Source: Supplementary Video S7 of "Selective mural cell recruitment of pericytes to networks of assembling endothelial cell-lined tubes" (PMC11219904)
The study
The authors co-culture human endothelial cells with one of two mural cell types, brain vascular pericytes or coronary artery smooth muscle cells, in 3D collagen gels in serum-free defined medium, and compare how the mural cells behave in this vessel assembly assay.

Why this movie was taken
It belongs to the set (S5 to S8) with endothelial cells, probably from human umbilical vein, primed with VEGF for 16 h before embedding. The mural cells here are most likely coronary artery smooth muscle cells, labelled with GFP (green). Endothelial cells are unlabelled and seen only in the grey transmitted-light image. Single panel, 10x objective. The methods give one image every 10 min over 0 to 72 h; the file's frame count does not match this exactly. No clock or scale bar is visible in the frames supplied.

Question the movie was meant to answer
How do the green mural cells and the unlabelled endothelial cells move, change shape and become positioned relative to each other over time?

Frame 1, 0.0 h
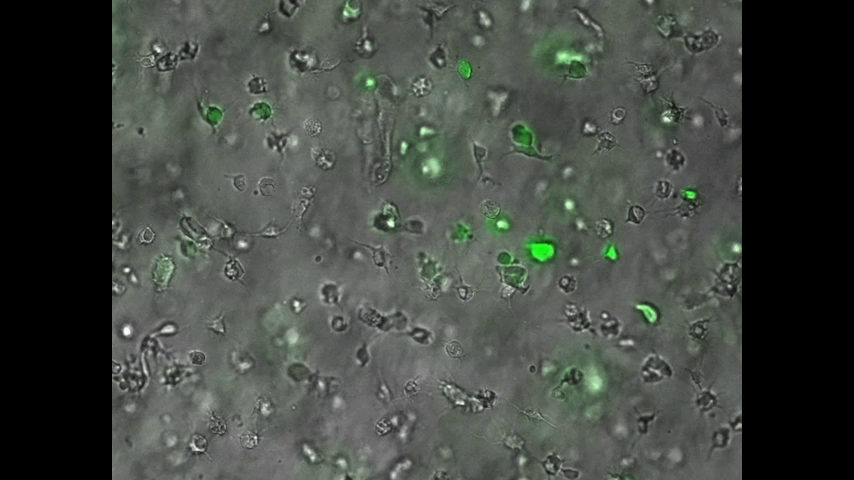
Endothelial cells and mural cells, most likely coronary artery smooth muscle cells, are at the start of assembling vessels from single cells in a 3D collagen gel. In this type of assay, endothelial cells grip collagen through integrins, form vacuoles that fuse into lumens, and cut the matrix with MT1-MMP, leaving tunnels through which cells can travel. In pericyte co-cultures, endothelial PDGF-BB and other factors draw in the mural cells, which help lay down basement membrane and keep tubes narrow (PMC9441561). VEGF priming is known to prepare endothelial cells for this response to defined factors. The movie tests whether the GFP-labelled mural cells migrate, elongate and settle along the tubes.

Right now the population is mostly dispersed. Many unlabelled endothelial cells are single and rounded, some with fine spiky protrusions probing the collagen, and several look vesicle-filled, probably from early vacuoles. A few have joined into short chains or clusters. One long, clear-walled profile is already there among single cells, so it is more likely a spread or damaged cell or a carried-over fragment than a lumen made in this culture. The GFP cells are scattered at several depths, mostly compact, with only a few extending a process. Some touch unlabelled cells, but none is clearly wrapped along a tube, so these contacts may simply reflect random seeding.

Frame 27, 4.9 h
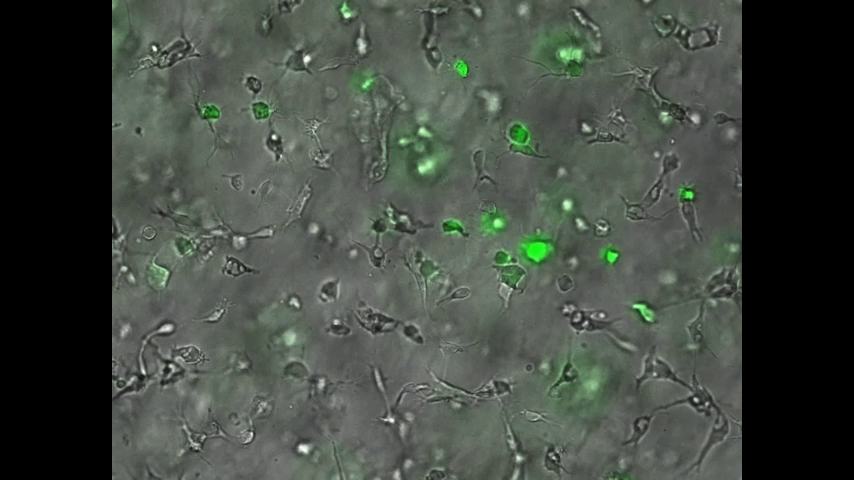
The endothelial cells have moved from rounded probing to elongation and joining, while the mural cells largely hold their places. Many endothelial cells that began spherical and blistered are now spindle-shaped or branched, with the change most obvious after about 2.5 h. In the lower right of the field, several have linked into a branching chain. One spiky cell beside the long clear-walled profile polarizes, crawls to its upper end and appears to join it by 4.9 h, so assembly here includes migration as well as stretching. This probably reflects integrin-based traction and Rho-family GTPase-driven actin remodelling, with local collagen cutting opening a path. Wide lumens are still not evident.

The GFP-labelled cells mostly keep compact bodies, but a few send out long, thin, branching processes, so they are sensing or gripping the matrix without much travel. Their contacts with endothelial cells arise mainly where they were already neighbours, which does not yet demonstrate recruitment.

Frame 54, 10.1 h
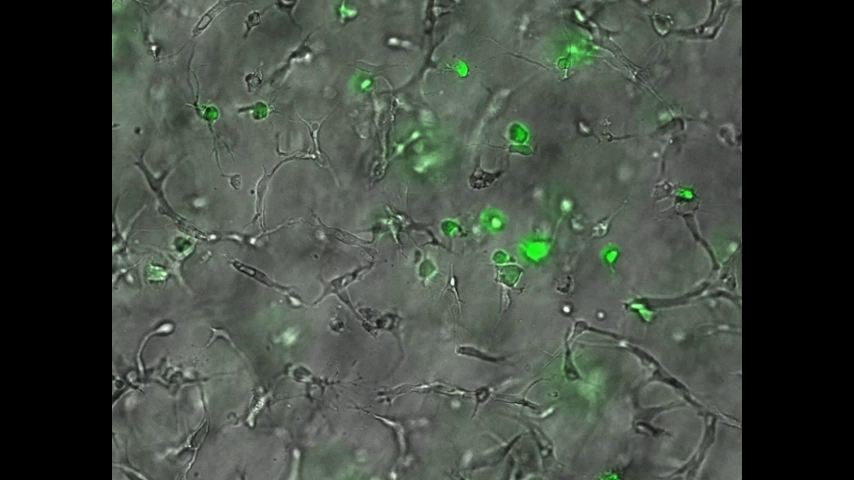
The endothelial cells are now building multicellular cords, while the mural cells remain nearly fixed. The lower-right chain lengthens and curves into a continuous, smooth-sided branch system, and spindle cells on the left join end to end. Endothelial traction and MT1-MMP-dependent collagen cutting probably drive this together, with new cell junctions stabilizing the links. Several cords show paired walls around a paler interior, consistent with early lumens, although one optical plane cannot prove they are open.

Assembly is not uniformly forward: a forked endothelial cell near the centre retracts by about 6.6 h and stays compact and granular, perhaps from lost adhesion or stress.

Most GFP-labelled bodies keep their positions, while some extend, withdraw or ruffle their edges. On the right, an endothelial branch reaches a nearly stationary GFP cell by 10.1 h, so this contact forms because the endothelium moves. Mural recruitment or spreading along tubes is still not evident.

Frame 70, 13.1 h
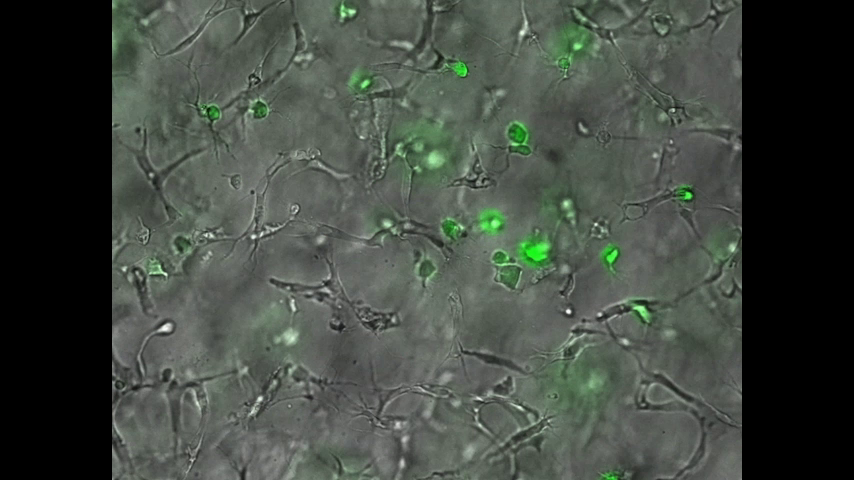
The endothelial cells are remodelling their network by making some links and dropping others, while the mural cells stay put. On the right, the endothelial branch that had reached a GFP cell migrates past it and by 13.1 h meets the end of the lower-right system, whose former long arm thins as a closed loop forms. That GFP cell now lies along the cord without having moved, so endothelial traffic alone can create apparent coating. Another endothelial cord end comes to abut the upper GFP cell after about 11.6 h.

Near the centre, a fine process probes downward, then thickens and reaches the horizontal cord by 13.1 h, as expected if a leading protrusion finds a partner and the cell body follows. A compact granular cell nearby re-extends spikes from about 11.6 h, so rounding is not necessarily death. On the left, a forked cell pulls out of its end-to-end link and branches anew, suggesting that junctions are still weak.

GFP cells adjust only their processes; active recruitment remains unseen.

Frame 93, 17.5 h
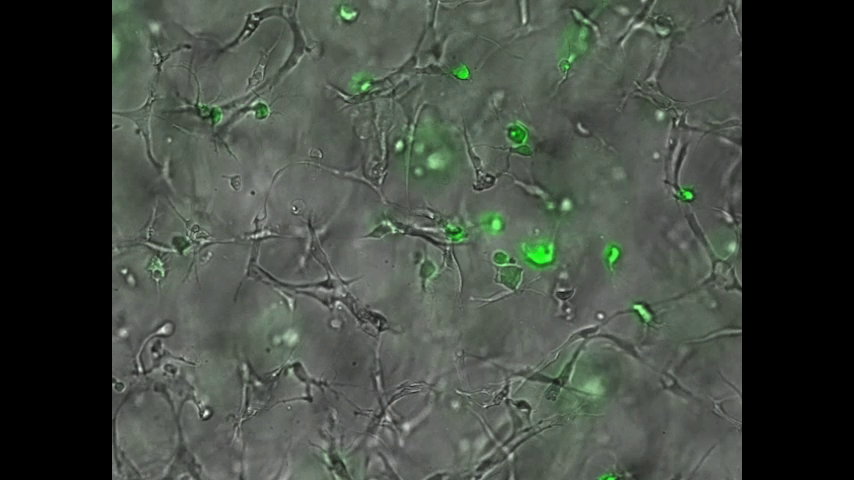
The endothelial cells keep rerouting the network, now running cords through the places where mural cells sit. Near the centre, the arched cord meets the vertical profile by about 13.9 h. A thick branch then grows down to the horizontal cord by 15.2 h and thins again, probably as cell bodies migrate through it. Endothelial processes gather around the GFP cell there, which barely shifts.

That cord has meanwhile lost its left-hand link, and the cells there connect instead to the granular cluster below. On the right, an endothelial branch swings upward, so by 17.5 h a continuous cord passes a fixed GFP cell. The lower-right loop comes apart after about 16 h, so closing a loop did not stabilize it. Traction and reuse of collagen tunnels could explain this turnover, but tunnels are not directly visible.

The lower-right GFP cell stays put as thick endothelial bodies leave it on a thin strand. Mural cells change only their edges and processes, so their association with cords still follows endothelial movement.

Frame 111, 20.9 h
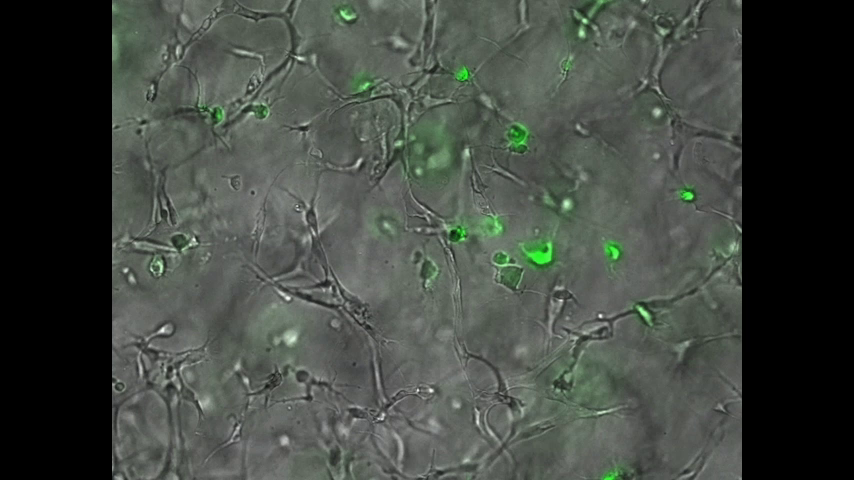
The endothelial cells are now joining separate parts of the network while abandoning other routes, again around stationary mural cells. Below the central GFP cell, a process advances along a faint strand while a branch from the lower system arches up to meet it. They connect by about 19.8 h, and the strand then thickens into a continuous cord. A second, thickening cord links the upper network to the same site, as the arched link from the left breaks. Fine strands probably guide the cells mechanically, either as thin protrusions or as collagen aligned by traction. To the right, a compact unlabelled cell elongates toward the lower cord from about 18.6 h, further evidence that rounded cells can recover.

Contacts with mural cells can also be lost: the right-hand cord withdraws by 20.9 h and leaves its GFP cell in place. Conversely, the lower-right GFP cell again lies on a thick cord. Endothelial movement both makes and breaks these associations, so stable mural coating is not yet evident.

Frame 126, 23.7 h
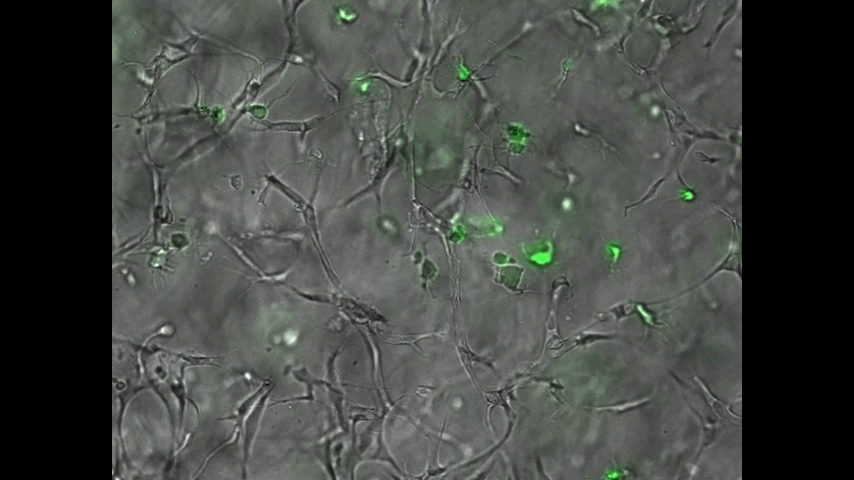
The endothelial cells keep trading links, while several mural cells become more active at their edges without leaving their sites. Between the two upper-left cords, a compact spiky endothelial cell stretches from about 21.8 h into a spindle that reaches a stationary GFP cell, and by 23.7 h it forms a thick strand there. Meanwhile the neighbouring cord lets go of the arched central link and ends blindly. The vesicle-rich central cell sends out a long process, and a side branch from the granular cluster grows to, or nearly to, the central vertical cord. At the lower right, a long endothelial arm detaches as an isolated spindle by 23.2 h. Weak junctions under strong actomyosin traction would explain such parallel gain and loss.

Several mural cells, including those on the lower-right cord and the lower left, turn ruffled or spiky, probably probing collagen or neighbours. At the upper edge, GFP signal withdraws toward the border, perhaps a retracting mural process. None spreads along a tube, so sustained mural coating remains unseen.

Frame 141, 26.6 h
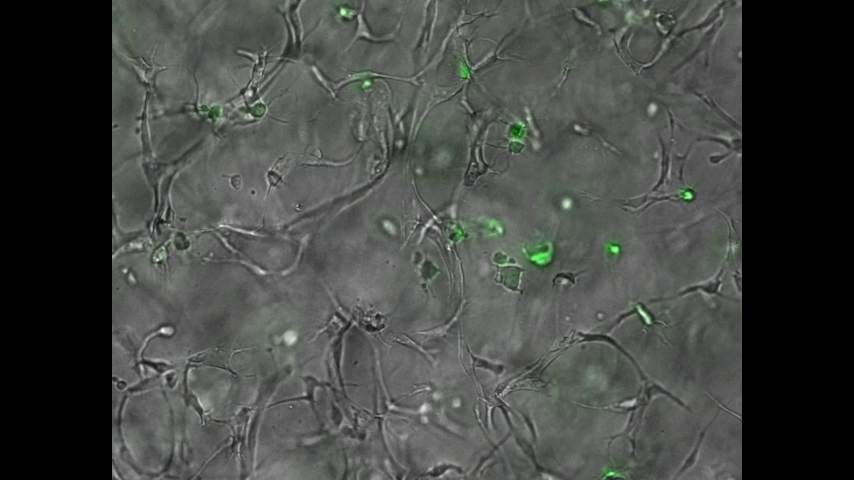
The endothelial cells are shifting the main routes of their network, probably by pulling on new junctions while weaker ones fail. The side branch from the granular cluster joins the central vertical cord by about 24.7 h. The cord then bends into it, so by 26.6 h the upper cord runs smoothly into the branch, as expected if actomyosin tension crosses a firm junction.

The cluster meanwhile loses its long cord to the upper left: this breaks at about 25.1 h, and the cell at its upper end retracts into a compact body. The vesicle-rich central cell's process replaces it as a long cord reaching the left network. At the lower right, the isolated spindle is back in an arched cord by 25.1 h, so detachment was reversible.

Mural bodies remain fixed. The blind upper-left cord reconnects past one GFP cell, while the thick strand at its left-hand neighbour disappears by 26.2 h. On the right, one GFP cell rounds up. Associations still follow endothelial traffic, not mural recruitment.

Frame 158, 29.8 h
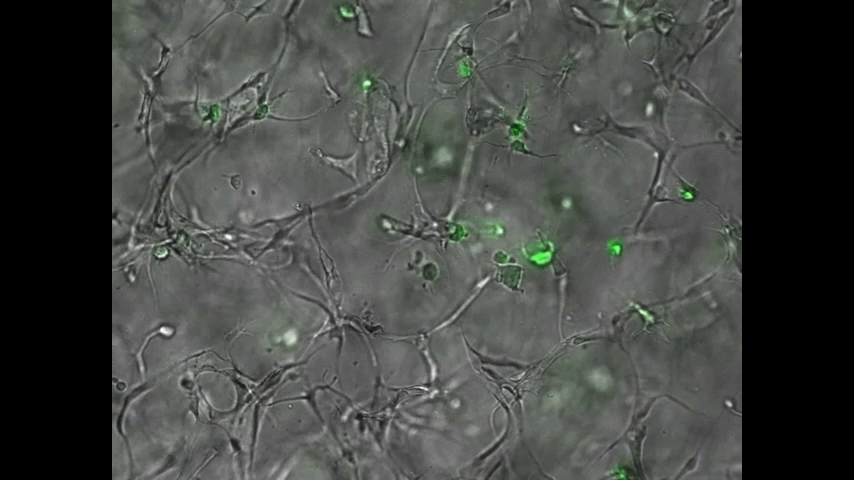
The endothelial cells are sending their bodies through the granular cluster to build a new route upward. From 27.2 h a cell beside the cluster pushes forked processes toward the left network; one lengthens steadily and meets the long cord by 29.8 h, while the left cord below the cluster thins and breaks. Rear release after forward attachment would explain this, with actomyosin pulling the cell forward. The clump of dark granules does not move along, so it may be debris or a dying cell rather than the source of these sprouts.

The central vertical cord releases from the central GFP cell by about 27.7 h, and its free end swings to abut another, stationary GFP cell. A new straight strand from above reaches the first by 28.7 h. The upper-left link breaks again by 27.7 h, stranding its GFP cell.

The upper-central mural cell does extend long, spiky processes, suggesting active probing, but its body stays put and it does not spread along a tube.

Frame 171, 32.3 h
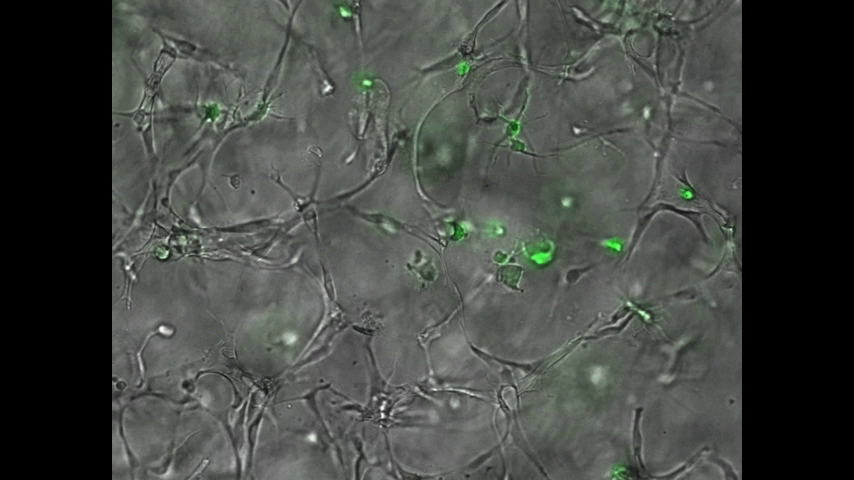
The endothelial cells are moving through their newly made link and beyond it. The vesicle-filled body below the long left cord climbs to the junction, while forked processes push past into open gel from about 31.2 h. The cord therefore serves as a migration route as well as an end point, probably with actin protrusion leading and actomyosin drawing up the body.

Nearby, the compact cell beside the central GFP cell stretches into a spindle bridging it to the long cord. By 32.3 h a thin endothelial strand from the lower network also reaches that site, as the straight strand from above and the neighbouring thick branch fade or withdraw. On the right, the strand below the large GFP cell is lost, leaving a compact body nearby, and a new arched branch forms.

Mural bodies stay fixed, but the upper-central mural cell now turns one of its spikes into a GFP-positive process longer than its own body, running toward an endothelial branch. This is a polarized mural response rather than mere ruffling. One previously rounded GFP cell becomes wedge-shaped from about 31.2 h, showing renewed adhesion or probing. Between the upper-left pair, endothelial bodies withdraw, but both GFP cells remain.

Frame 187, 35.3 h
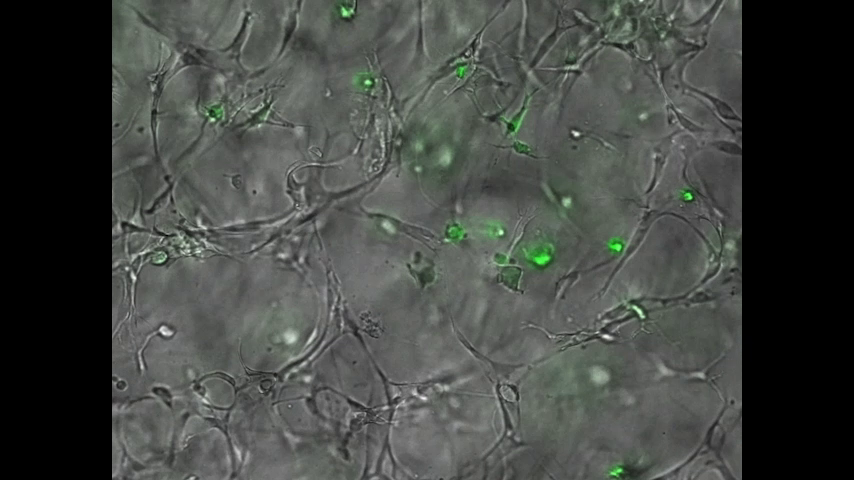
The endothelial cells are turning probing sprouts into links while releasing other routes. At the left junction, the forked processes curl during 33.8 to 34.4 h, and one reaches the long clear-walled profile by 34.8 h, forming a small arch above the main cord. The branch below thins to a strand as the main cord smooths, probably because bodies and tension shift into the upper route.

The strand from the lower network to the central GFP cell breaks by 32.9 h, and the arched cord above that cell fades after 34.4 h, so that meeting point was temporary. On the right, an endothelial arch joins the cord carrying a GFP cell, while that cord's left end loosens and forks.

Most mural bodies hold their places, but two cells are now changing shape in a lasting direction. The upper-central mural cell polarizes into a wedge tapering into a long GFP-positive process that starts to fork near the endothelial branches. In the upper-left pair, an endothelial body draws back from one GFP cell, while its neighbour lengthens into a spiky spindle where endothelial strands meet. The wedge-shaped GFP cell farther right, by contrast, rounds up again by 33.8 h.

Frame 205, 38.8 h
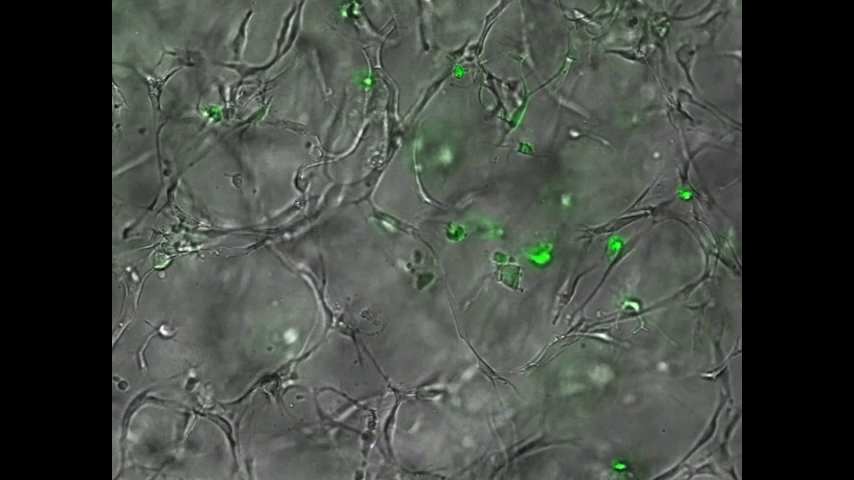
The endothelial cells are building longer through-routes by joining sprouts from opposite sides of gaps. Beside the upper-left GFP pair, an unlabelled process lengthens from about 35.9 h, meets the small compact body on the new arch by 37.0 to 37.6 h, and forms a continuous link by 38.8 h. Near the centre, the lower network again sends a strand upward; it joins the spindle beside the central GFP cell by 38.8 h and continues into the right-hand cord as one long sweep. The stem below that node fades from about 37.0 h, as expected if tension and cell bodies shift to the new route.

On the right, an endothelial strand comes to end at a GFP cell, which becomes pear-shaped in place, perhaps pulled by or adhering to it. The upper-central mural cell forks into two long processes, one running toward a second, faint GFP cell, and from about 37 h its body starts to follow them away from its original GFP neighbour, which stays put. Process first and body second is how a migrating cell moves in collagen, so this mural cell is probably migrating actively. It has not spread over a cord.

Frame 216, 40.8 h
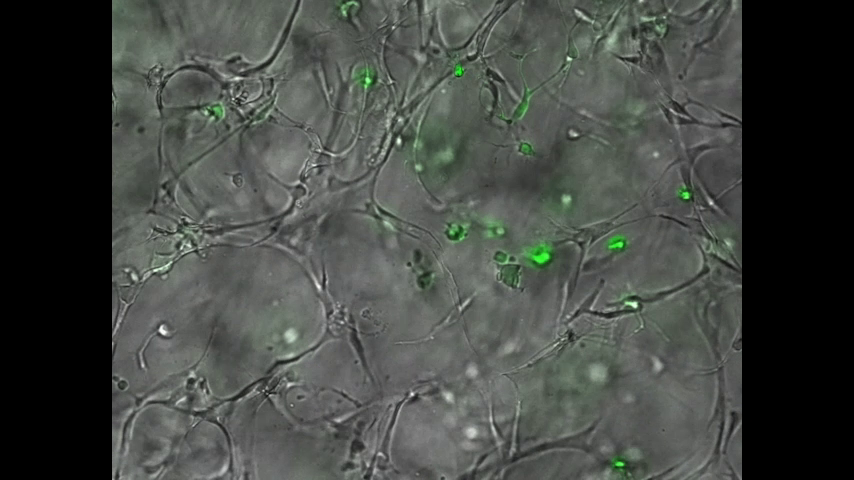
The endothelial cells are closing one network loop while opening another, probably because traction on new links strains weaker ones. At the upper left, a spiky endothelial node sends an arm over one GFP cell. It bridges to the cord from above by about 39.5 h and then thickens, as expected if cell bodies follow the first process. A thin unlabelled strand also runs from the left cord to the neighbouring spindle-shaped GFP cell by 40.8 h.

Near the centre, the long sweep fails: its lower end thins and parts from the right-hand cord by about 39.9 h, and strands there now drop toward the lower network. On the fading strand, a compact endothelial body thickens from 39.5 h and forks sideways, suggesting that a cell is exploring a new direction.

The upper-central mural cell makes the clearest mural movement so far: its body travels about one diameter along its forked process in 2 h and leaves a thin trailing process behind. On the right, a thick cord forms past a stationary GFP cell, while its neighbour changes from pear-shaped to oval as its strand lets go, suggesting earlier tethering. At the far left, a faintly GFP-positive compact cell flattens along the cord only at about 40.8 h, too briefly to establish spreading.

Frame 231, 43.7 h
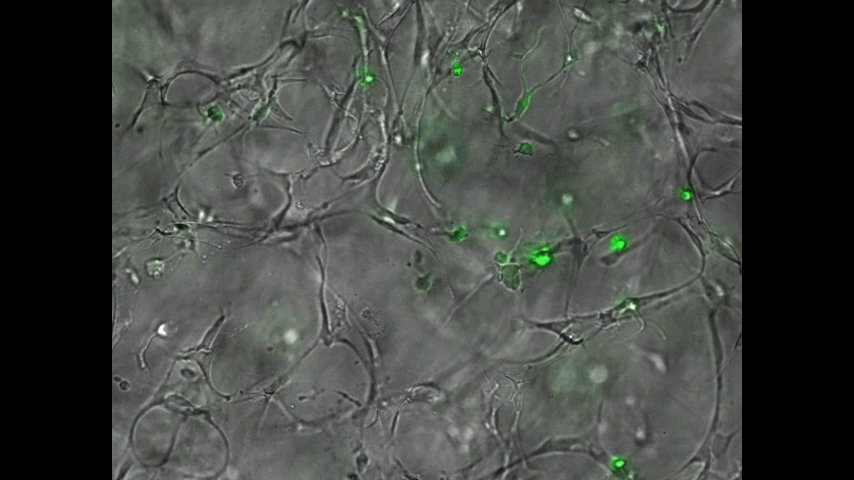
The endothelial cells are leaving failing links and crawling into new ones, using most mural cells as fixed sites. Near the centre, the sideways-forked endothelial cell leaves its fading strand and moves as a spindle to the compact GFP cells by about 42.2 h. Its long tail then shortens through 43.7 h, while the abandoned strand becomes a blind end. This fits leading-edge adhesion followed by actomyosin-driven rear release.

Below the granular cluster, a descending leg reaches the lower network by about 42.2 to 42.7 h, while the left loop's upper arch disappears. A diagonal cord joins the lower and right-hand networks by 43.3 h, and the neighbouring endothelial pair lets go and sprouts fine branches.

At the far left, the faintly GFP-positive cell rounds up as its cord is lost, so its flattening was not stable coating. Other mural cells are more committed. The GFP cell at the upper edge elongates downward from about 41.8 h to near its GFP neighbour. The upper-central cell keeps its spindle body and three long processes, one meeting an endothelial strand. The spindle-shaped GFP cell at upper left now lies lengthwise along an endothelial cord, a candidate for association, although wrapping is not resolved.

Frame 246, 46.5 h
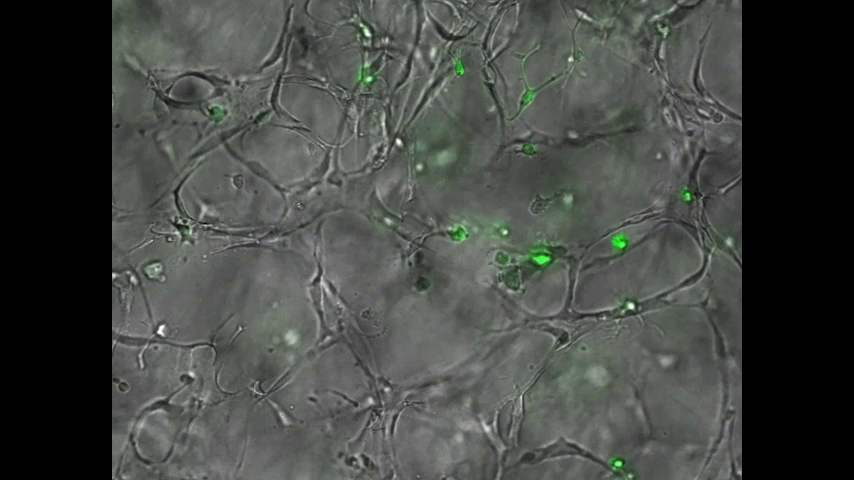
The endothelial cells are closing several loops at once while neighbouring links fail, so actomyosin traction and weak junctions probably still outpace stabilization. On the right, an upper arch and a thickening vertical link enclose a bright GFP cell in a ring by about 45.2 to 46.5 h; that cell has not moved. Below this ring, an endothelial branch forms a cord down to the lower network. At the upper left, two endothelial arms meet by 46.5 h, completing a smooth-walled polygon.

Meanwhile the long curved strand from above retracts toward its upper end, the upper-right cord frays into separate cells, and the lower-left junction comes apart as a new horizontal strand reaches in from the left edge by about 45.2 h.

An unlabelled endothelial strand lengthens alongside another stationary GFP cell in the upper centre. The elongated upper-edge mural cell shortens into a spiky body, separate from its GFP neighbour, so its extension was transient rather than coating.

